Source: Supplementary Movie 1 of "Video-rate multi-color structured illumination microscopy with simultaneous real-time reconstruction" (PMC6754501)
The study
The authors build a fast multi-colour SIM microscope. Each SIM image is computed from nine raw frames (three pattern angles, three phases). They link the cameras to GPU reconstruction software, so that images can be computed during the experiment.

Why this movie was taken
It records an operator surveying stained U2OS osteosarcoma cells, moving the sample and adjusting focus. The top panel is a video of the computer screen and room: in the software, the left window is the on-the-fly SIM image and the right window the wide-field image. The bottom row shows offline SIM reconstructions: left, 488 nm channel (MitoTracker Green, mitochondria); middle, 647 nm channel (ER-Tracker Red, endoplasmic reticulum); right, overlay (apparently cyan and magenta, respectively). Each dye may also stain the other organelle as background. Several cells are visited in succession. Acquisition 10.4 dual-colour SIM frames per second, 2 ms illumination per raw frame; playback speed not stated. Scale bar 10 µm.

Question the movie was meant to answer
What can the operator see of mitochondria and endoplasmic reticulum while moving and focusing, and how do the SIM and wide-field views compare in detail and timing?

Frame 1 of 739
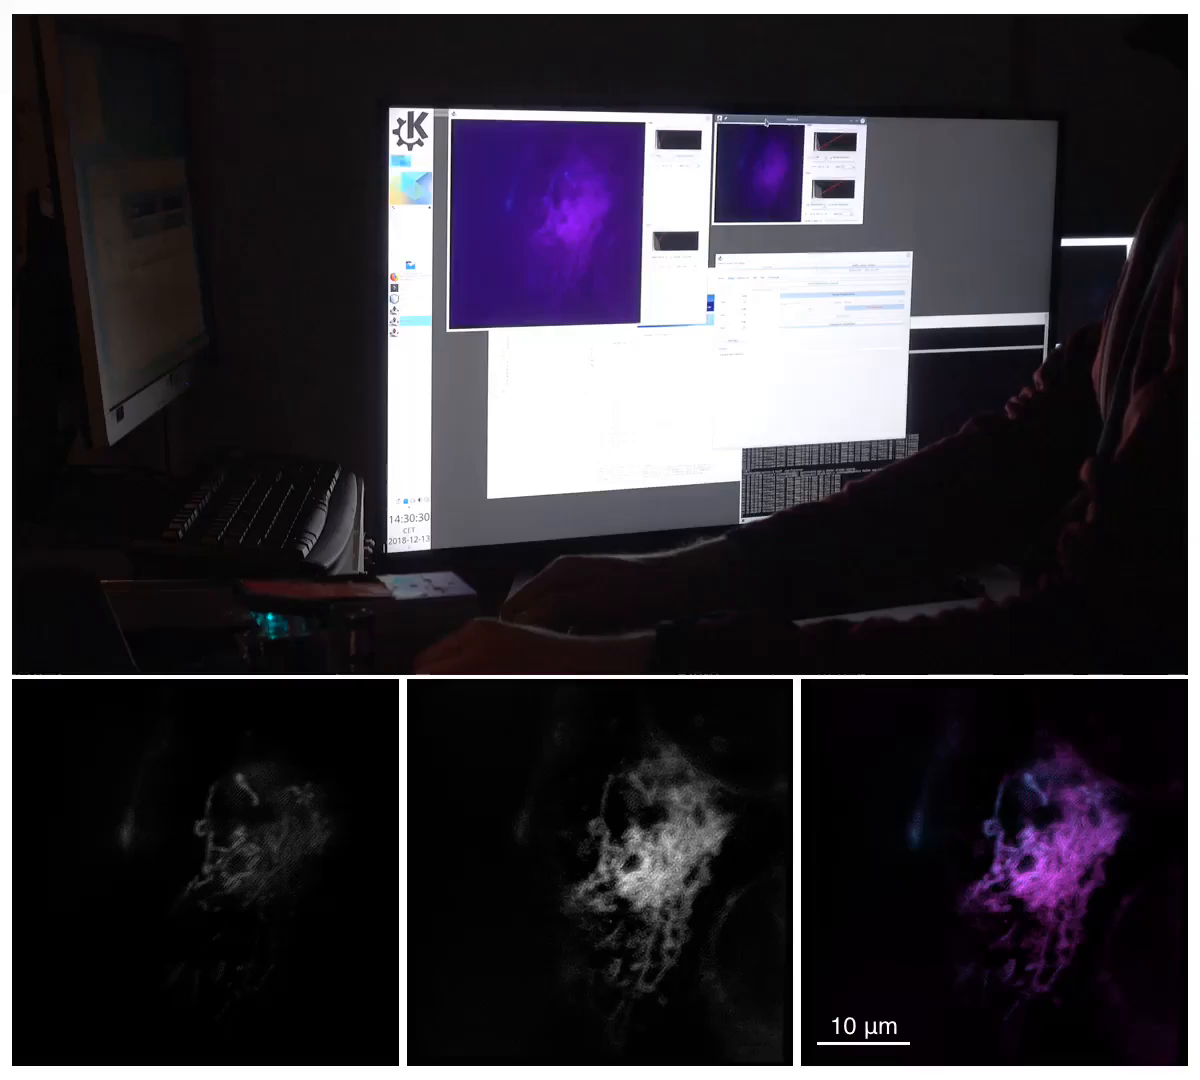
These are living or recently living U2OS cells, flat adherent osteosarcoma cells in which two membrane systems share the cytoplasm. Mitochondria make ATP and are known to fuse, divide and travel along microtubules. The ER, continuous with the nuclear envelope, makes proteins and lipids and stores calcium; in other work its tubules touch mitochondria, exchange lipid and calcium, and mark fission sites. MitoTracker Green mainly reports where mitochondria lie, and ER-Tracker Red where ER membrane lies. The survey probes how much of this architecture survives while the operator moves and focuses. At about 96 ms per dual-colour image, organelles usually shift very little between frames, so sudden whole-field changes will mean stage or focus movement.

Here one cell holds a dense ER-Tracker mass with dark gaps, breaking into looped and worm-like strands toward one end. Those strands resemble mitochondria, so they may partly be dye spillover rather than ER tubules. MitoTracker picks out fainter threads, including a long filament and a small loop at the cell's margin, suggesting that at least some mitochondria are elongated rather than fragmented. A blurred streak beside the cell probably belongs to a neighbour out of focus. The live SIM window already resolves gaps and strands that wide-field merges into haze.

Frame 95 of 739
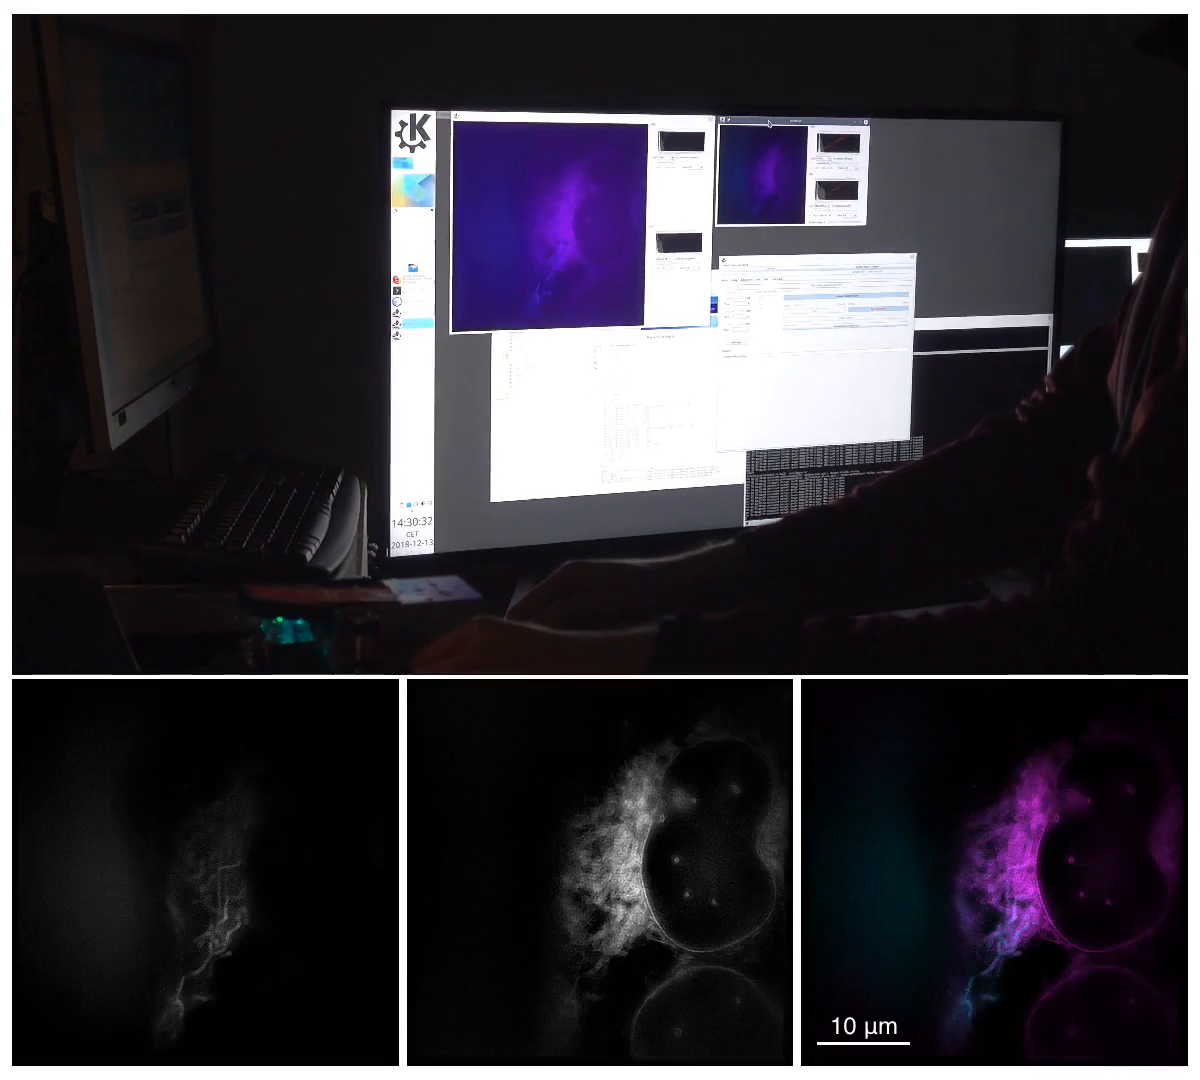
The survey has slid past the nucleus that the first cell's ER adjoins and on to its neighbour, about 38 µm in roughly one second, far too fast for the cells themselves to have moved. Until that slide the reconstruction holds one unchanging image, without fresh noise or dimming, so the first cell's constant loop and filament say nothing about how still its organelles were. Everything then smeared along one axis, a sign of stage travel. In a brief stop on the way, the first cell's ER mass, loop and filament lay against a nucleus containing small rings, so this is probably its own nucleus, and the blurred streak sharpened into mitochondrial threads of a neighbour.

ER-Tracker now outlines an indented nucleus and part of that ringed one as thin rims. These are the nuclear envelope, continuous with the dense ER packed beside the indented nucleus. Their sharpness suggests a focus near mid-nucleus. Spots inside the nuclei are probably tubular envelope infoldings seen end-on, although dye bound to nucleoli could contribute. MitoTracker shows branching threads leading away from the ER mass, where the two organelles are easier to tell apart. The live SIM window shows the thread and a faint nuclear outline, while wide-field shows mostly haze.

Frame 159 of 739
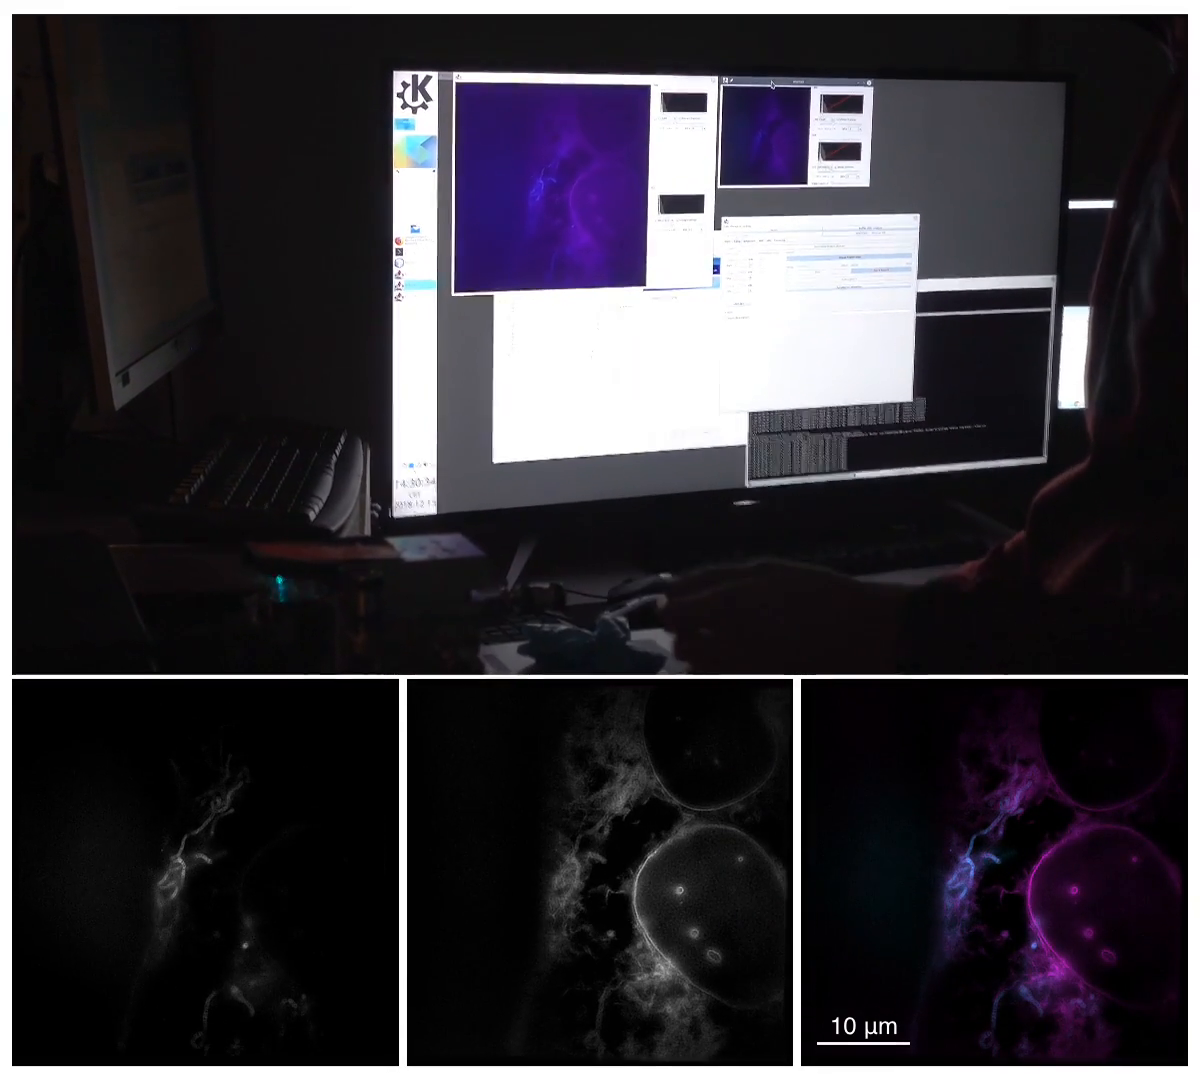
The operator has brought the survey about 15 µm back toward the ringed nucleus, and the rapid slide and smearing of both organelles together again mark stage travel. Once it stopped, the mitochondria and nuclear envelopes kept essentially the same shapes for about a second, so organelle movement was negligible on this timescale.

ER-Tracker now traces nearly the whole envelope, with a lacy ER patch against one flank. Several spots inside this nucleus appear as hollow rings about 1–1.5 µm across. That favours envelope infoldings cut crosswise, their membrane surrounding a cytoplasmic core, although staining around nucleoli remains possible without a focal series.

MitoTracker resolves the branching threads into a looped cluster. The curled mitochondria beside the ringed nucleus are the loop and filament of the first cell, back in view and still recognisable, consistent with an elongated rather than fragmented population. One short branched strand beside the envelope appears with ER-Tracker but barely with MitoTracker, so it is probably ER. The live SIM window shows the nuclear rim, spots and threads, while the small wide-field view shows little beyond the brightest cluster.

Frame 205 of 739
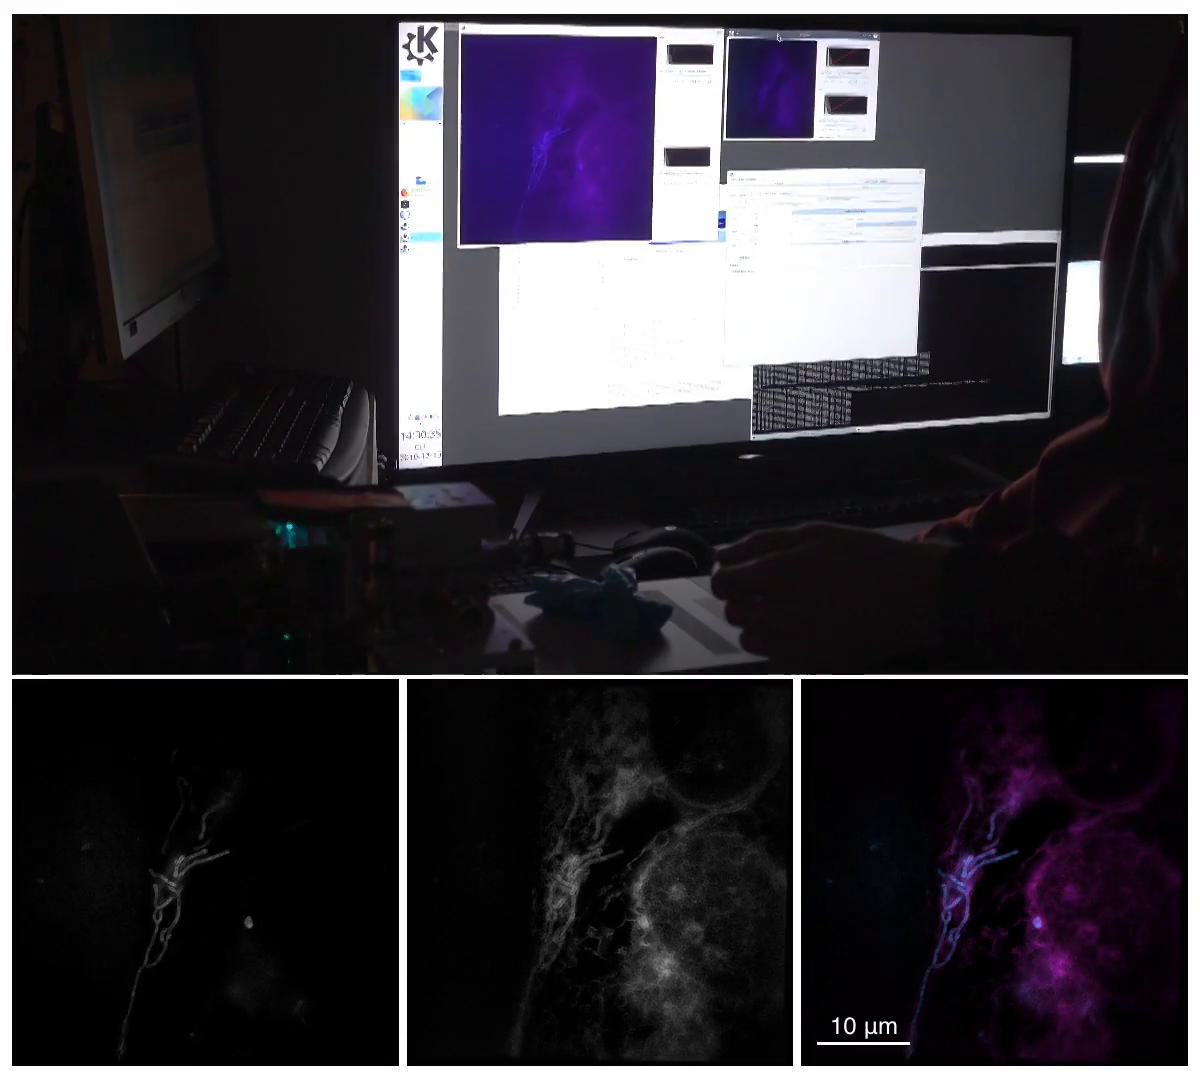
The same cells are now being cut at a different height, probably nearer the coverslip. Within about a second their outlines stay put, yet the second nucleus abruptly changes from a crisp ER-Tracker rim to a mottled disc. This fits the envelope seen nearly face-on, together with ER beneath or above the nucleus. The sharp rings inside it soften into patches at the same positions. Infoldings running through the nucleus could do this, but so could out-of-focus light or nucleolar staining.

The curled mitochondria beside this nucleus drop out of focus, while MitoTracker resolves the looped cluster into separate threads and a filament extending about 10 µm from it. Such filaments probably lie in thin, spread cytoplasm. ER-Tracker shows these threads too, probably through spillover, but the short branched strands near the nucleus lack MitoTracker, strengthening their identification as ER tubules. The live SIM window picks up the filament at about the same time as the refocus, while wide-field remains hazy.

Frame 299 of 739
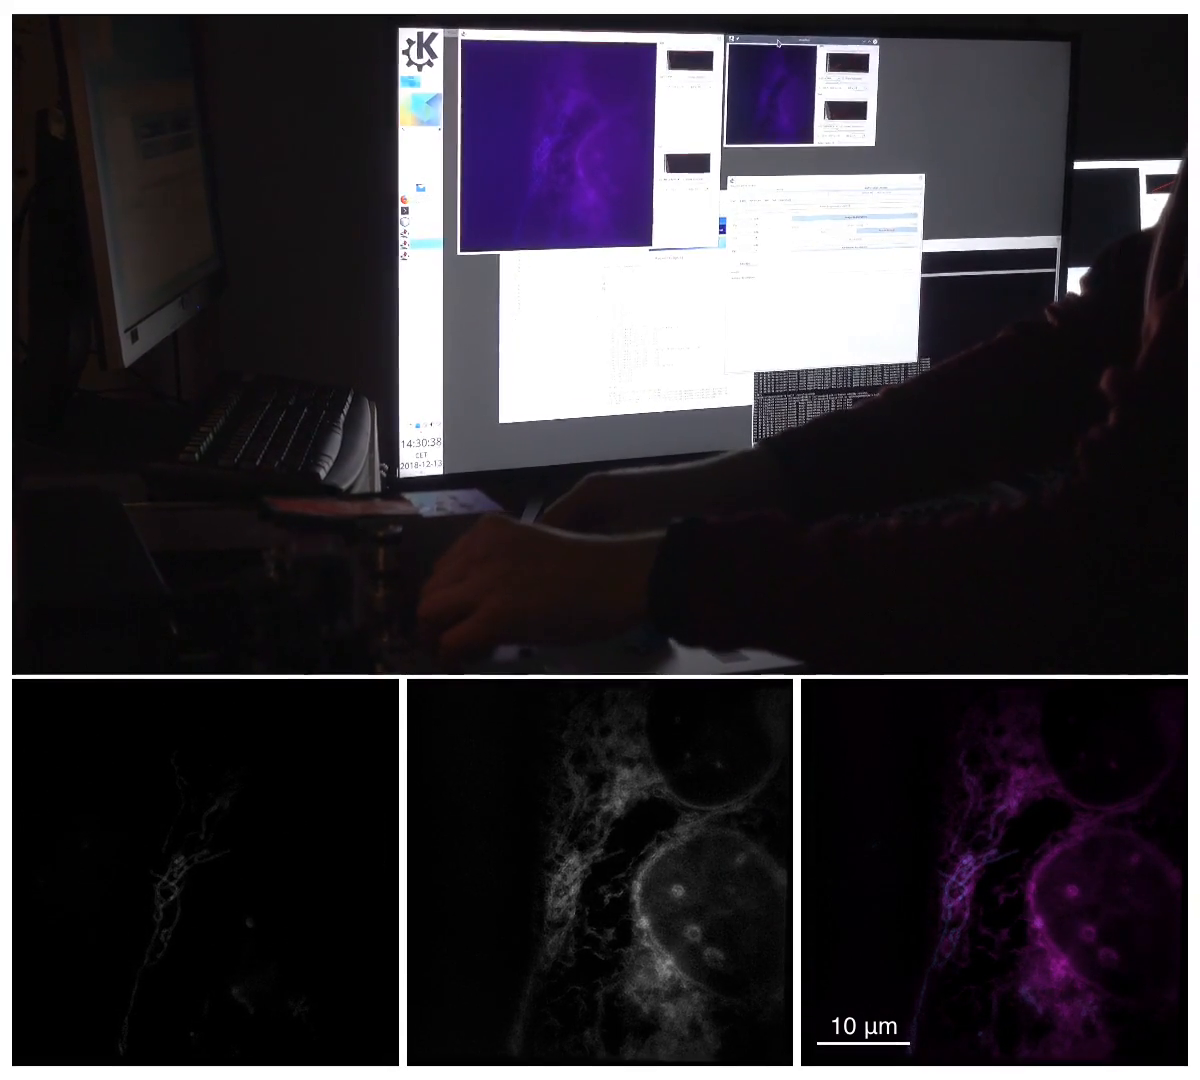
The cells are again cut nearer mid-nucleus, while their organelles hold almost still for about three seconds by the on-screen clock. Within the first fraction of a second the second nucleus changes back from a mottled disc to an ER-Tracker rim, broader than before, so the cut is at an intermediate height and the mottling came from focus, not envelope remodelling. The hollow rings return at the same places, showing that they are stable structures inside the nucleus, but this still does not separate envelope infoldings from staining around nucleoli. Short, kinked strands between this nucleus and the looped mitochondria stay sharp without MitoTracker, consistent with peripheral ER tubules.

The mitochondrial cluster and its filament keep their layout, with no clear fission or fusion, yet MitoTracker dims. A small first drop accompanies refocusing. With the cells then at rest, MitoTracker over the cluster loses nearly 60% in three seconds while ER-Tracker over the same threads loses about a tenth, which points to bleaching, although dye loss is possible. Since the ER-Tracker copy of these threads did not fade in step, it is unlikely to be bleed-through of MitoTracker light; ER-Tracker bound to mitochondria, or ER running alongside, fits better. The live SIM window retains the nuclear rim and cluster, which wide-field blurs.

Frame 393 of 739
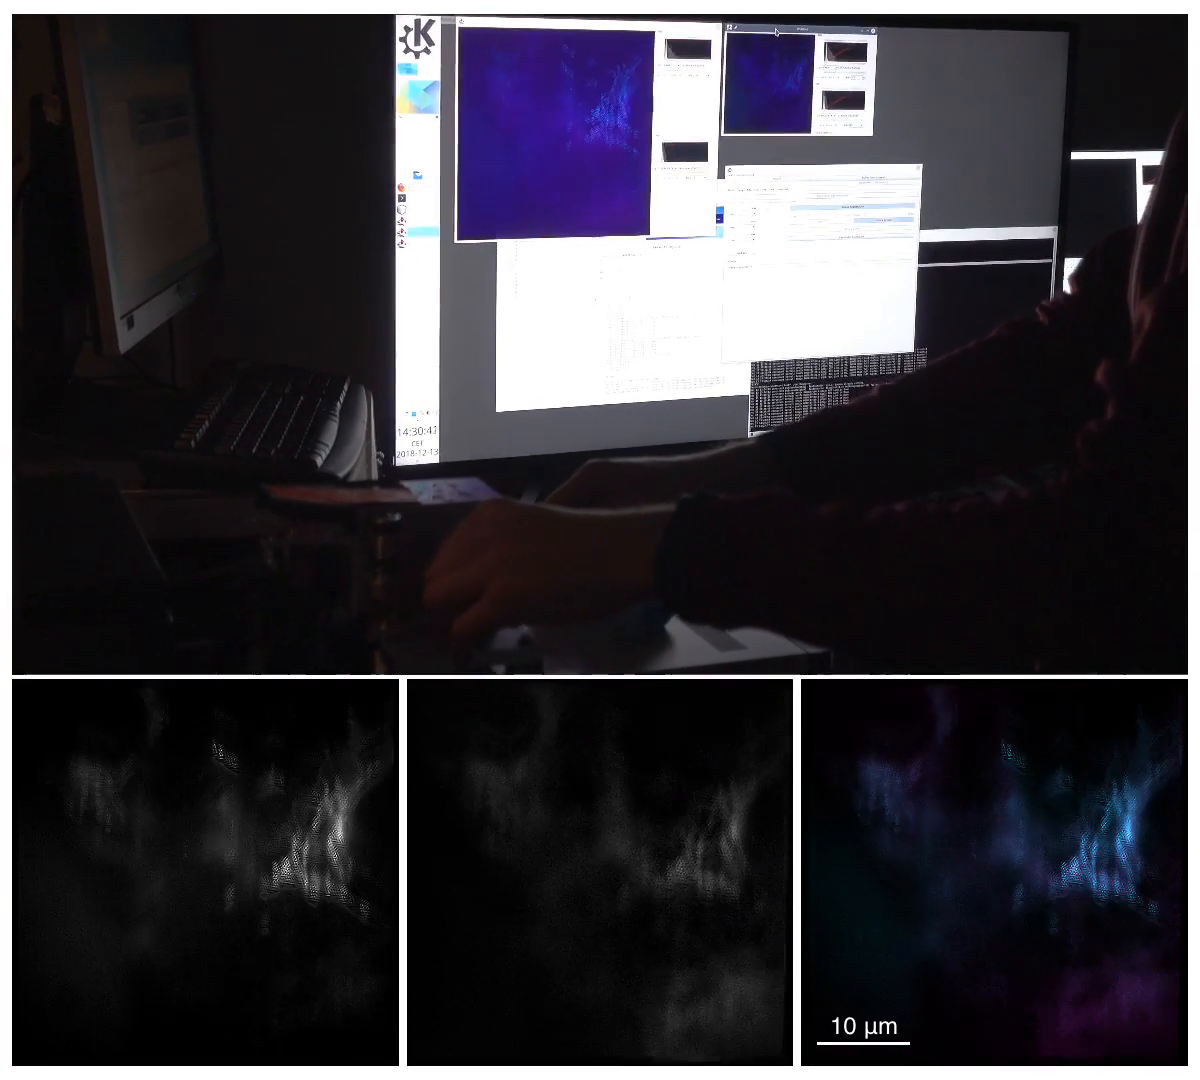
The survey leaves an already-seen cell and enters neighbours whose mitochondria hold far more visible dye. After a fast stage move, ER-Tracker outlined the indented nucleus met earlier, with dense ER filling its notch. A further move of about 25 µm brought in a different nucleus, capped by an ER mesh with rounded dark gaps. MitoTracker was faint there and followed the mesh walls instead of filling the gaps, so the gaps are more likely vesicles or other unlabelled bodies than mitochondria. The mesh kept its shape until the stage moved again.

The next cells then appeared with bright, branched and curled mitochondria in a triangular cluster beside a dim nuclear rim, with two tapering arms and a few short, separate mitochondria nearby. The meshed cell was dim although it had only just come into view, so the contrast probably reflects uneven dye uptake between cells at least as much as bleaching. The same strands in ER-Tracker are probably cross-staining of mitochondria.

Now these mitochondria look shredded into parallel streaks because the sample moved between the raw frames; the fine stripes are not cristae, and nothing suggests fragmentation. Live SIM and wide-field show the new cluster at nearly the same moment, wide-field more softly. The broad MitoTracker haze alongside may be a rounded cell above focus.

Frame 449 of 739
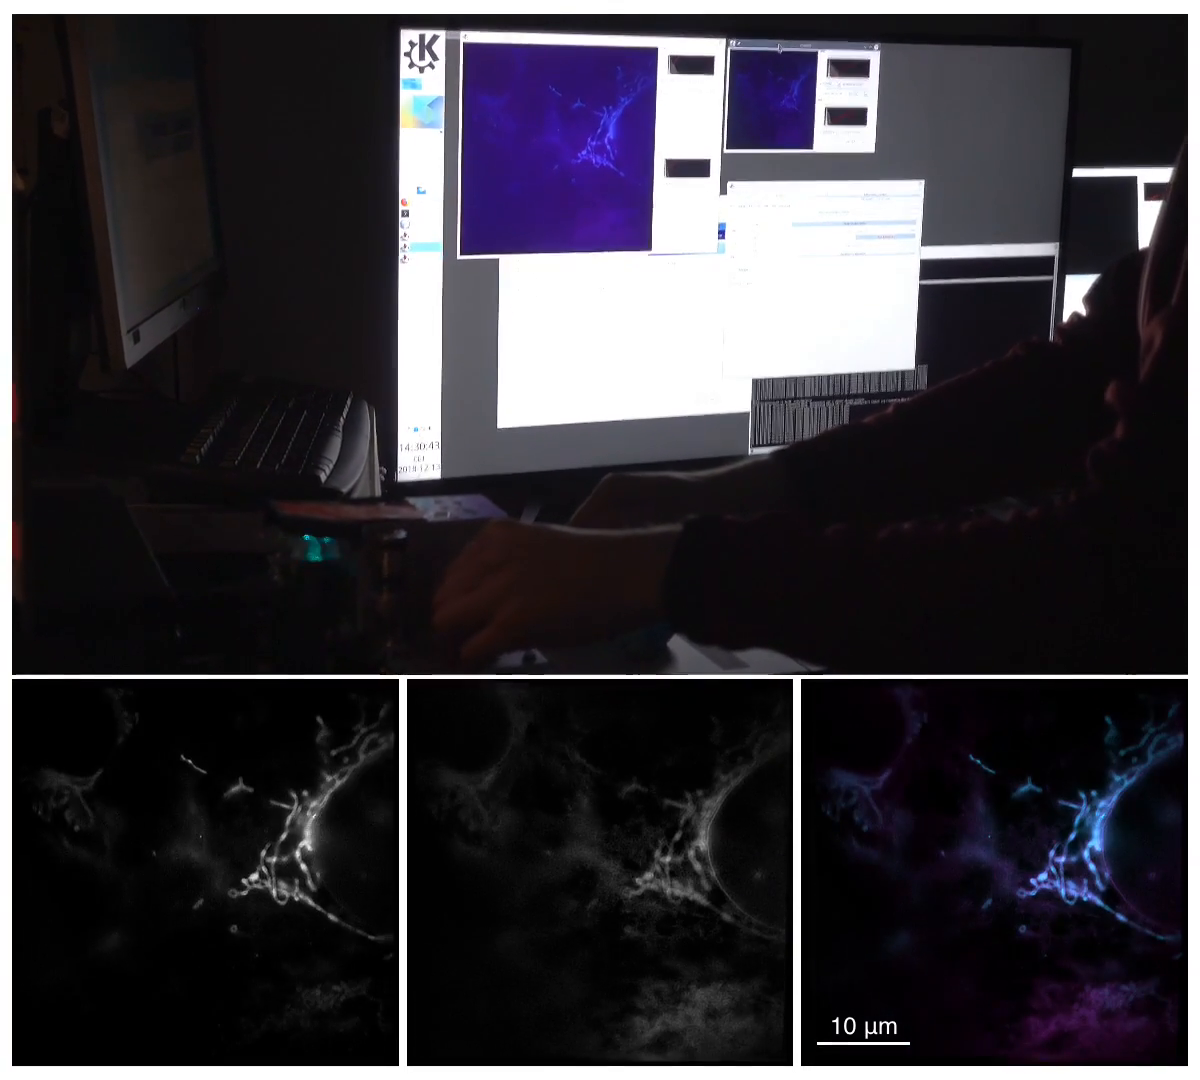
These mitochondria form an intact, branched network pressed against a nucleus. Within about two seconds on the on-screen clock, they go from streaked to sharp, blur twice and return with the same branches and free fragments, so the streaks came from sample movement and refocusing, not remodelling.

The last blur was a sideways slide of about 3 µm, which brings more of the nucleus into view inside its ER-Tracker rim, while mitochondria in the neighbouring cell fade, as expected if they lie at another height. ER-Tracker also traces that neighbour's nuclear rim beside its own looped mitochondria. In the main cell, mitochondria follow the envelope in two arms, in cytoplasm squeezed along the nucleus. A few short mitochondria lie apart, and one small MitoTracker ring may be a doughnut-shaped or curled mitochondrion.

Beyond the cluster, ER-Tracker shows a fine lace with little MitoTracker, probably tubular ER, and the ER of the meshed cell passed earlier remains as a hazy patch that regains some texture. The broad MitoTracker haze recedes, supporting an out-of-focus source. Live SIM now separates the branches; wide-field shows them more softly.

